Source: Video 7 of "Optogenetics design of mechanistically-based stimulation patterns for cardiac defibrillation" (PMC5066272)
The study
The authors built a wide-field macroscope that maps electrical activity across whole, isolated, perfused mouse hearts while a scanned blue laser (473 nm) stimulates chosen patterns on the surface. The hearts express the light-gated channel Channelrhodopsin2 (ChR2-tdTomato) in heart muscle; contraction is blocked with blebbistatin.

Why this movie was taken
It belongs to a set of four comparing ChR2 stimulation patterns (single point, single line, triple line, whole left ventricle) before they were used on arrhythmias. From the file order this should be the single line, but no label confirms it. The heart is loaded with a red-shifted voltage-sensitive dye (di-4-ANBDQPQ). Colour shows fractional fluorescence change (ΔF/F0): cyan is baseline, red is electrical activation. Single panel, no averaging in space or time. Filmed at 2,000 frames per second; the printed clock runs from 0.0 to 74.5 ms, 0.5 ms per frame. About 0.1 mm per pixel.

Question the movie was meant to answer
Does this light pattern change electrical activity in the heart, and if so where, when and how does activation spread over the surface?

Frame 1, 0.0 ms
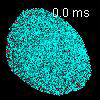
The ventricular muscle is at rest, between beats: the voltage dye reads baseline across the whole visible surface of this isolated, perfused mouse heart. The few deviating pixels are scattered singly, with a small cluster at one margin, and probably reflect noise in unaveraged data, because a real action potential would recruit neighbouring, coupled cells into a coherent patch.

The surface is a sheet of cardiomyocytes joined by gap junctions. In a normal beat, the conduction system excites the ventricles. Each cell that reaches threshold opens its sodium channels, fires, and passes current to its neighbours, so excitation travels as a wave, generally faster along the muscle fibres than across them. Potassium currents then repolarize the cells. Blebbistatin uncouples this electrical cycle from contraction, so dye changes can be read as voltage rather than movement.

Here the myocytes also carry ChR2, a cation channel opened by blue light. Illuminated cells should depolarize directly, and if they reach threshold, unlit muscle should follow by conduction. The test is whether activation begins in a light-defined shape, presumably a line, and then spreads beyond it. A line should launch broad fronts from both sides and shorten the distance each must travel. Nothing in this frame yet shows where the light will fall.

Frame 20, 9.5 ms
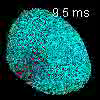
The first ventricular myocytes are now firing, and they do so as one compact group, not across the whole surface. Averaged over neighbouring muscle, the dye stays at baseline until about 7.5 ms. At 8.0 ms a patch of under 1 mm² rises a little over 1 mm inside one long margin, and by 9.5 ms it covers about 13% of the visible surface. The muscle on the opposite side remains at rest. The marginal cluster seen at 0.0 ms never grew and has faded, which supports reading it as noise.

The patch is still a mixture of activated and baseline points, as expected if many cells are early in their upstroke, but its roughly tenfold growth in 1.5 ms means that excitation is already spreading outward from the first cells. Probably blue light opened ChR2 there and the inward current brought the cells to threshold. The patch is only about one and a half times longer than wide, so it looks more like a focus than a line. Video compression blurs its borders, the light itself is not shown, and a spontaneous beat breaking through to the surface could look similar.

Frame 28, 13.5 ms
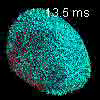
The depolarized patch has become a propagating wave: myocytes that have fired are now exciting their neighbours through gap junctions. From the focus just inside the starting margin, activation reaches the margin itself, runs both ways along it and moves inward. The activated area grows from about 13% of the visible surface at 9.5 ms to about half by 13.5 ms. The leading edge runs obliquely across the heart, and muscle toward the opposite margin is still near baseline.

The front covers about 0.6 mm per millisecond toward the ends of the heart and about 0.4 toward the far side. These are rough figures, but they fit regenerative, sodium-current-driven conduction and are too fast for passive spread. Electrode mapping of paced mouse left ventricle gave about 0.3 m/s along the fibres [PMC3106008]. Cells near the focus stay depolarized, so repolarization has not visibly begun.

The early elongation did not persist: by 10.0 ms the patch was nearly round. That is how a wave from a small source looks. A line partly out of view is not excluded, and neither is a spontaneous breakthrough.

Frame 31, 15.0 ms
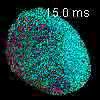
The wave keeps recruiting resting myocytes cell to cell, now nearing both ends of the heart as well as moving across it. Between 13.5 and 15.0 ms raised dye signal appears in muscle toward one end that was mostly at baseline, strengthens at the opposite end, and extends past the midline; the activated share of the surface grows from about half to about two thirds. The far margin is still at rest. The spread toward the ends is about 1 mm in 1.5 ms, in line with the earlier estimate, although video compression updates the picture in blocks, so the straight edge beside the resting muscle is not a true wavefront shape.

No second site has fired ahead of the wave, which points to a single source near the starting margin. That alone does not separate light from a spontaneous beat. In normal mouse hearts the left ventricular surface was usually activated first from the apex, and in some hearts from a breakthrough along the left margin [PMC7957598], so a natural beat can also start in one place. ChR2 remains the probable trigger. The earliest-activated muscle stays depolarized, with no clear repolarization.

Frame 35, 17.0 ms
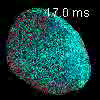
The wave's strongest recruitment has shifted to one end of the heart, while its advance toward the far margin has become hard to follow. Between 15.0 and 17.0 ms, myocytes near that end show denser raised dye signal, peaking around 16.5 ms and still strong at 17.0 ms, consistent with neighbours being brought to threshold by current through gap junctions. Across the heart, the border with resting muscle blurs and shifts only slightly, short of the roughly 1 mm expected at 0.5 m/s. Conduction may be slower in that direction, for example across the fibres, but noise and block-wise video updating could hide a weak front.

Central muscle looks somewhat closer to baseline than at 15.0 ms. This could be early repolarization, since mouse ventricular action potentials are known to fall quickly once transient potassium currents open. The change is only slightly above the flicker, so I hold it as tentative. No separate activation site appears on the far side, which still favours a single source near the starting margin.

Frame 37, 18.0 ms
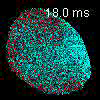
Depolarized myocytes are now clearest at both ends of the heart and along the starting margin, and about four fifths of the visible surface has activated. At the end where recruitment was strongest, raised dye signal reaches further toward the far side; at the opposite end it is also more evident near the far corner. The picture at 18.0 ms is a full video refresh, yet it still shows the far margin at rest. The slow advance across the heart since 15.0 ms is therefore real, not just delayed updating, and may reflect slower conduction in that direction.

Muscle just inside the starting margin, the first to fire, has lost about a quarter of its signal since the previous refresh at 12.0 ms. Some 9 to 10 ms after activation, this modestly supports early repolarization, which is plausible for mouse muscle, where transient potassium currents act quickly. The centre is quieter for another reason: its signal has changed little since 12.0 ms and is only about half that at the end of strongest recruitment. It has not visibly recovered; its response may be incomplete at some depths, or weakly recorded.

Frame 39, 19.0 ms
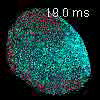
The wave is now turning toward the far side from both ends of the heart, as depolarized myocytes there pass current to their resting neighbours. Between 18.0 and 19.0 ms the activated share of the visible surface grows from about 82% to 86%. The gain lies mainly beside the end of strongest recruitment and near the opposite far corner. The middle of the far margin still reads near baseline, so conduction straight across the heart is lagging behind these two routes.

The central myocytes stay partly depolarized: averaged over neighbouring muscle, their dye signal hardly changes in this millisecond, although isolated raised points fade almost everywhere as video smoothing follows the sharp 18.0 ms picture. That fading should not be read as repolarization.

The delay across the heart could mean slow conduction or local block beyond the centre, for example across the fibres or where a curved front must feed a large area of resting muscle. The movie does not show fibre direction, so this is a guess.

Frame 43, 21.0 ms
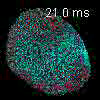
The last resting myocytes on the far side are now being recruited, so activation there was late, not absent. Between 19.5 and 20.5 ms, raised dye signal builds near the far corner, at the end opposite the strongest recruitment, while a second arm extends from the other end. The far margin activates first at its two ends and last in its middle, at about 21.0 ms, when nearly the whole visible surface has risen above baseline; only a narrow strip at the margin is still early in its upstroke. Two arms of one wave have therefore closed in from the ends, each supplying gap-junction current.

Just beyond the centre, activation is delayed by about 5 ms over roughly half a millimetre. Direct conduction across the heart was thus very slow or locally blocked there. Block-wise video updating makes the exact figure uncertain.

Central muscle also becomes more depolarized, as its later layers or neighbours fire. The starting rim has lost some of its raised signal, which could be early repolarization in early-activated cells, though it is noisy there.

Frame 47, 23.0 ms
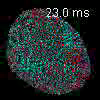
The myocytes in the middle of the far side, the last to fire, are now depolarizing strongly, which completes activation of the visible surface. Between 21.0 and 23.0 ms their averaged dye signal climbs from just above baseline to among the highest on the heart, and no coherent resting patch is left between the two arms. This supports convergence: fronts arriving from both ends meet, and the last cells receive gap-junction current from both sides. A front emerging within the wall could add to it, and block-wise updating rules out a reliable speed.

The centre, activated only partly until now, rises by about 40% over the same 2 ms. The dye is seen through some depth of muscle, so this second rise may report deeper cells firing late, or light scattered from the strongly depolarized far side.

Muscle just inside the starting margin remains depolarized, at roughly 70% of its early peak. Its recovery is partial at most.

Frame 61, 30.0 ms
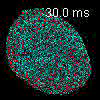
The wave has reached all the visible muscle and repolarization has begun, probably as potassium currents outweigh the remaining inward current. Dye signal averaged over the surface peaks at about 24 to 25 ms and is highest in the middle of the far side, where the two arms met. That last patch fills completely, so convergence is well supported. By 30.0 ms the average still stands near 80% of its 24.0 ms level. Both pictures are full video refreshes, so the comparison is fair: the ventricle is mostly still depolarized, and the far side stays highest.

The starting muscle, which had dipped at 18.0 ms, is back at 24.0 ms to its 12.0 ms level, and it declines from there with the rest. A second rise shared with the centre could report deeper cells that fired late, or scattered light from neighbouring muscle. Re-firing of the first cells is less likely so soon after activation, when sodium channels are still inactivated. No new wave has followed, and the decline is broad rather than a sharp returning front.

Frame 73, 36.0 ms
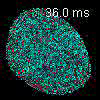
The ventricular myocytes are repolarizing together, with no sign of renewed excitation. Between 30.0 and 36.0 ms, both sharply refreshed pictures, dye signal averaged over the surface falls from about 80% to about 60% of its 24.0 ms level. The fall is present at the starting side, the centre, both ends and the far side, and the far side, last to fire, remains highest. Isolated raised points look scattered because the data are noisy, but the average beneath them is clearly above rest.

This gradual decline is unlike the sweep of activation, as expected when potassium currents slowly win over the remaining inward current. It is still far from complete, so much of the muscle is probably refractory and could not yet carry a second wave.

No line-shaped region stays depolarized longer than its surroundings, so there is no visible sign of sustained local ChR2 current; the pulse timing is not shown. With no returning front, the movie so far shows one propagated response and no re-entry.

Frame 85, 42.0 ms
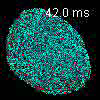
The ventricular muscle continues to repolarize, and no new excitation appears. Between the sharply refreshed pictures at 36.0 and 42.0 ms, the averaged dye signal falls from about 60% to just under half of its 24.0 ms level, while isolated raised points change only a little. No group of cells rises or travels.

Most regions pass half recovery between about 38 and 42 ms, although the starting side fired some 12 ms before the far side. Recovery is therefore more synchronous than activation. Gap-junction current can even out differences in repolarization between neighbours, and the first cells to fire may have longer action potentials. The dye also blends signal from several depths, which would mask differences between regions.

The slow decline fits potassium currents working against a low, longer late phase, as is typical of mouse action potentials. Sodium channels are probably only starting to recover from inactivation, so the continued quiet is still partly refractoriness.

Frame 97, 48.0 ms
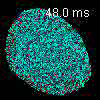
The ventricular muscle is still repolarizing, now slowly, and no group of cells fires. From 42.0 to 48.0 ms, two sharply refreshed pictures, the averaged dye signal falls from just under half to just under 40% of its 24.0 ms level. The raised points that lined one stretch of rim have thinned, while others now sit along a different stretch. Such relocation without a connecting front is noise in thin, dim tissue, but the average across thousands of points is not, so a low late phase shared by all the cells is the better reading.

The outward potassium currents are probably only slightly larger than the remaining inward current, which makes the late phase long. In another study, perfused mouse left ventricle was about 90% repolarized 36 ms after its peak [PMC4774402]. Recovery here looks slower, though residual motion or dye drift could add to the tail.

The quiet argues against rapid re-entry. It cannot tell a light-triggered beat from a spontaneous one.

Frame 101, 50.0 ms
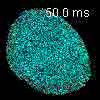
The ventricular muscle remains quiet, with no group of myocytes firing again. The isolated raised dye points seen at 48.0 ms are almost gone within half a millisecond across the whole surface. That is too abrupt and uniform for repolarization. Video smoothing after the sharp 48.0 ms picture explains it, and the averaged signal hardly moves over the same 2 ms. A few raised points flicker near the end of strongest recruitment, but they shift from picture to picture and recruit no neighbours, so they are not a new activation site.

The muscle is not yet fully at rest: its averaged signal is still clearly above the level before the wave. The far-side myocytes fired less than 30 ms ago and are probably still refractory, since mouse left ventricle in another study needed about 45 ms before it could be re-excited [PMC4774402]. Their silence therefore says little yet about whether a stimulus or a lingering wavefront is present.

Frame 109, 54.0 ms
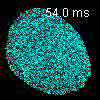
The ventricular muscle goes on recovering, and no group of myocytes fires between 50.0 and 54.0 ms. Isolated raised dye points reappear across the whole heart within the last half millisecond, but this is a full video refresh restoring noise that had been smoothed away. A real wave would start at a site and, at roughly 0.5 m/s, advance only about a quarter of a millimetre in that time. These points appear everywhere at once, and gap-junction coupling should not allow single cells to be depolarized among resting neighbours.

Beneath that noise, the refreshed average stands near 30% of its 24.0 ms level, lower than the nearly 40% at 48.0 ms. Slow repolarization shared by all the visible muscle is the simplest explanation, with residual motion or dye drift as possible contributors.

The first-fired cells, some 45 ms past activation, have probably regained much of their excitability, while the far side may still be partly refractory. The quiet suggests that neither light nor a surviving wavefront is re-exciting the recovered part.

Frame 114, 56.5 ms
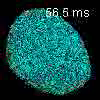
No new wave appears in the ventricular muscle from 54.0 to 56.5 ms, and its slow recovery continues too gradually to follow over so short a time. The isolated raised dye points seen at 54.0 ms vanish across the whole heart within half a millisecond, repeating the loss after 48.0 ms. Again this is video smoothing, since cells that fired at different times would not all repolarize at once.

A few weakly raised points appear toward one end of the heart at 56.5 ms, with a few more at the nearby rim. They are faint, have baseline neighbours and are present only in this last picture, so they are probably noise. If those myocytes were really firing, gap-junction current should recruit a patch growing about half a millimetre over the next millisecond.

The averaged signal is still above its level before the wave, so the muscle is not yet fully at rest. At nearly 50 ms after the first activation, the first-fired cells have probably recovered most of their excitability, and their quiet more likely reflects a lack of any new stimulus than refractoriness.

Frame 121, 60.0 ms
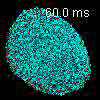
The ventricular muscle approaches rest from 56.5 to 60.0 ms, and no myocytes start a new wave. The faint points that appeared toward one end at 56.5 ms are gone within half a millisecond and recruited no neighbours, which supports reading them as noise. Isolated raised dye points then return across the whole heart at 60.0 ms, as they did at 54.0 ms, when the video fully refreshes. They are somewhat commoner near the rim, where thin, dim tissue probably gives noisier ΔF/F0 values. The refreshed average has dropped to a little over 20% of its 24.0 ms level, from about 30% at 54.0 ms, so the late phase is still ending.

Smoothing between refreshes could hide a weak signal, but probably not another broad wave, since the first sweep stayed visible through it. The last-fired far-side cells are now about 39 ms past activation and probably near the end of their refractory period, while the first-fired cells should be excitable. The continued silence fits one propagated response without re-entry, but still cannot show whether light or a spontaneous beat started it.

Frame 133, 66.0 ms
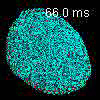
The ventricular muscle is close to rest from 60.0 to 66.0 ms, and no group of myocytes starts a new wave. Between these two sharply refreshed pictures, isolated raised dye points sit in different places and become fewer, still somewhat commoner along parts of the rim. Each one is noise, but the averaged signal falls again, from a little over 20% to about 17% of its 24.0 ms level. A small depolarization shared by all the cells is therefore probably still fading, although residual motion or dye drift could contribute.

A small, faint off-baseline patch appears near one end around 64.0 ms, but it is weaker by 65.0 ms and has not spread. A propagating response should have widened by about half a millimetre in that millisecond, so this is probably noise or compression.

Some 45 ms after the last far-side cells fired, most muscle is probably excitable again, and its silence suggests that no new stimulus or returning wavefront has reached it.

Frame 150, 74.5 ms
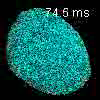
The ventricular muscle ends the movie quiet: from 66.0 to 74.5 ms no group of myocytes fires. Isolated raised dye points are lost by 67.5 ms, return with the refresh at 72.0 ms and are smoothed away again. Faint off-baseline patches near the margins at 70.0 and 73.0 ms fade without widening, so they show no conducted response. The refreshed average is unchanged between 66.0 and 72.0 ms, levelling off at about 17% of its 24.0 ms value. It has not quite returned to its starting level, so a trace of depolarization, slight motion or dye drift remains.

Overall, the visible surface produced one activation, beginning at about 8 ms just inside one margin, sweeping toward both ends, and closing on the middle of the far side at about 21 to 24 ms. The following 50 ms without a new wave argues against rapid re-entry, although the unseen side is not recorded.

The spread fits sodium-current firing passed on through gap junctions, then slow repolarization by potassium currents. ChR2 current probably started it, but with no light marker, line-shaped onset or unstimulated comparison, a spontaneous beat cannot be excluded.

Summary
Ventricular myocytes form a gap-junction-coupled sheet: cells that reach threshold fire through sodium channels, excite their neighbours, then repolarize through potassium currents. With blebbistatin blocking contraction, the dye mainly reports voltage, and ChR2 lets blue light depolarize illuminated cells directly.

The visible muscle rests at first. At 8.0 ms a focus of under 1 mm² rises just inside one long margin, and by 9.5 ms it covers about 13% of the surface. The wave reaches half the surface by 13.5 ms, moving at roughly 0.6 m/s toward the ends and 0.4 m/s across. At 18.0 ms both ends and the starting margin are depolarized while the far margin rests. Two arms then close in from the ends, and the middle of the far side fires last, from about 21 ms. Average signal peaks at 24 to 25 ms and decays slowly: about 80% of its 24.0 ms level at 30.0 ms, just under half at 42.0 ms, about 30% at 54.0 ms and 17% at 66.0 and 72.0 ms. These percentages come from the colour scale, so they are approximate. No second wave follows through 74.5 ms.

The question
This movie answers the question partly. It clearly shows where, when and how activation spread: one focus at 8.0 ms, spread to both ends, convergence on the far side at about 21 to 24 ms, then slow recovery without re-entry.

It does not by itself establish that light caused the wave, because the light's position and timing are not shown and no unstimulated recording of this heart was identified. In two companion recordings with a nearly identical outline, probably the same heart, activation starts elsewhere: at mid-surface in one and at three separate sites in the other. Origins that change between recordings fit control by the light pattern, but natural beats can also start at a single breakthrough [PMC7957598]. The onset here is a compact focus, not a line. Noise and video compression limit local speeds and exact borders.

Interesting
1. Activation straight across the heart is held up just beyond the centre, by about 5 ms over roughly half a millimetre, so the far side is excited from both ends. This could be slow conduction across fibres, local block, or a front arriving through the wall. I am fairly sure of the converging arms, less so of the cause. Uncompressed activation maps, fibre imaging and pacing from other sites would test this.

2. The starting muscle dips by about a quarter at 18.0 ms and rises again by 24.0 ms, and the centre, only partly activated until then, roughly doubles its signal. Early repolarization followed by deeper cells firing late, or light scattered from the far side, could explain it. My confidence in the change is moderate and in its cause low. Optical and electrical action potentials agree only moderately with near-infrared dyes [PMC4400155], so microelectrodes at several depths would help.

3. Recovery is slow and nearly synchronous: most regions reach half recovery at about 38 to 42 ms, although they fired up to 12 ms apart. Coupling between cells, longer action potentials near the start, ChR2 current, or blending over depth could do this; motion or dye drift may add to the tail. Comparing electrically paced and light-paced beats, with the light pulse recorded, would separate them.

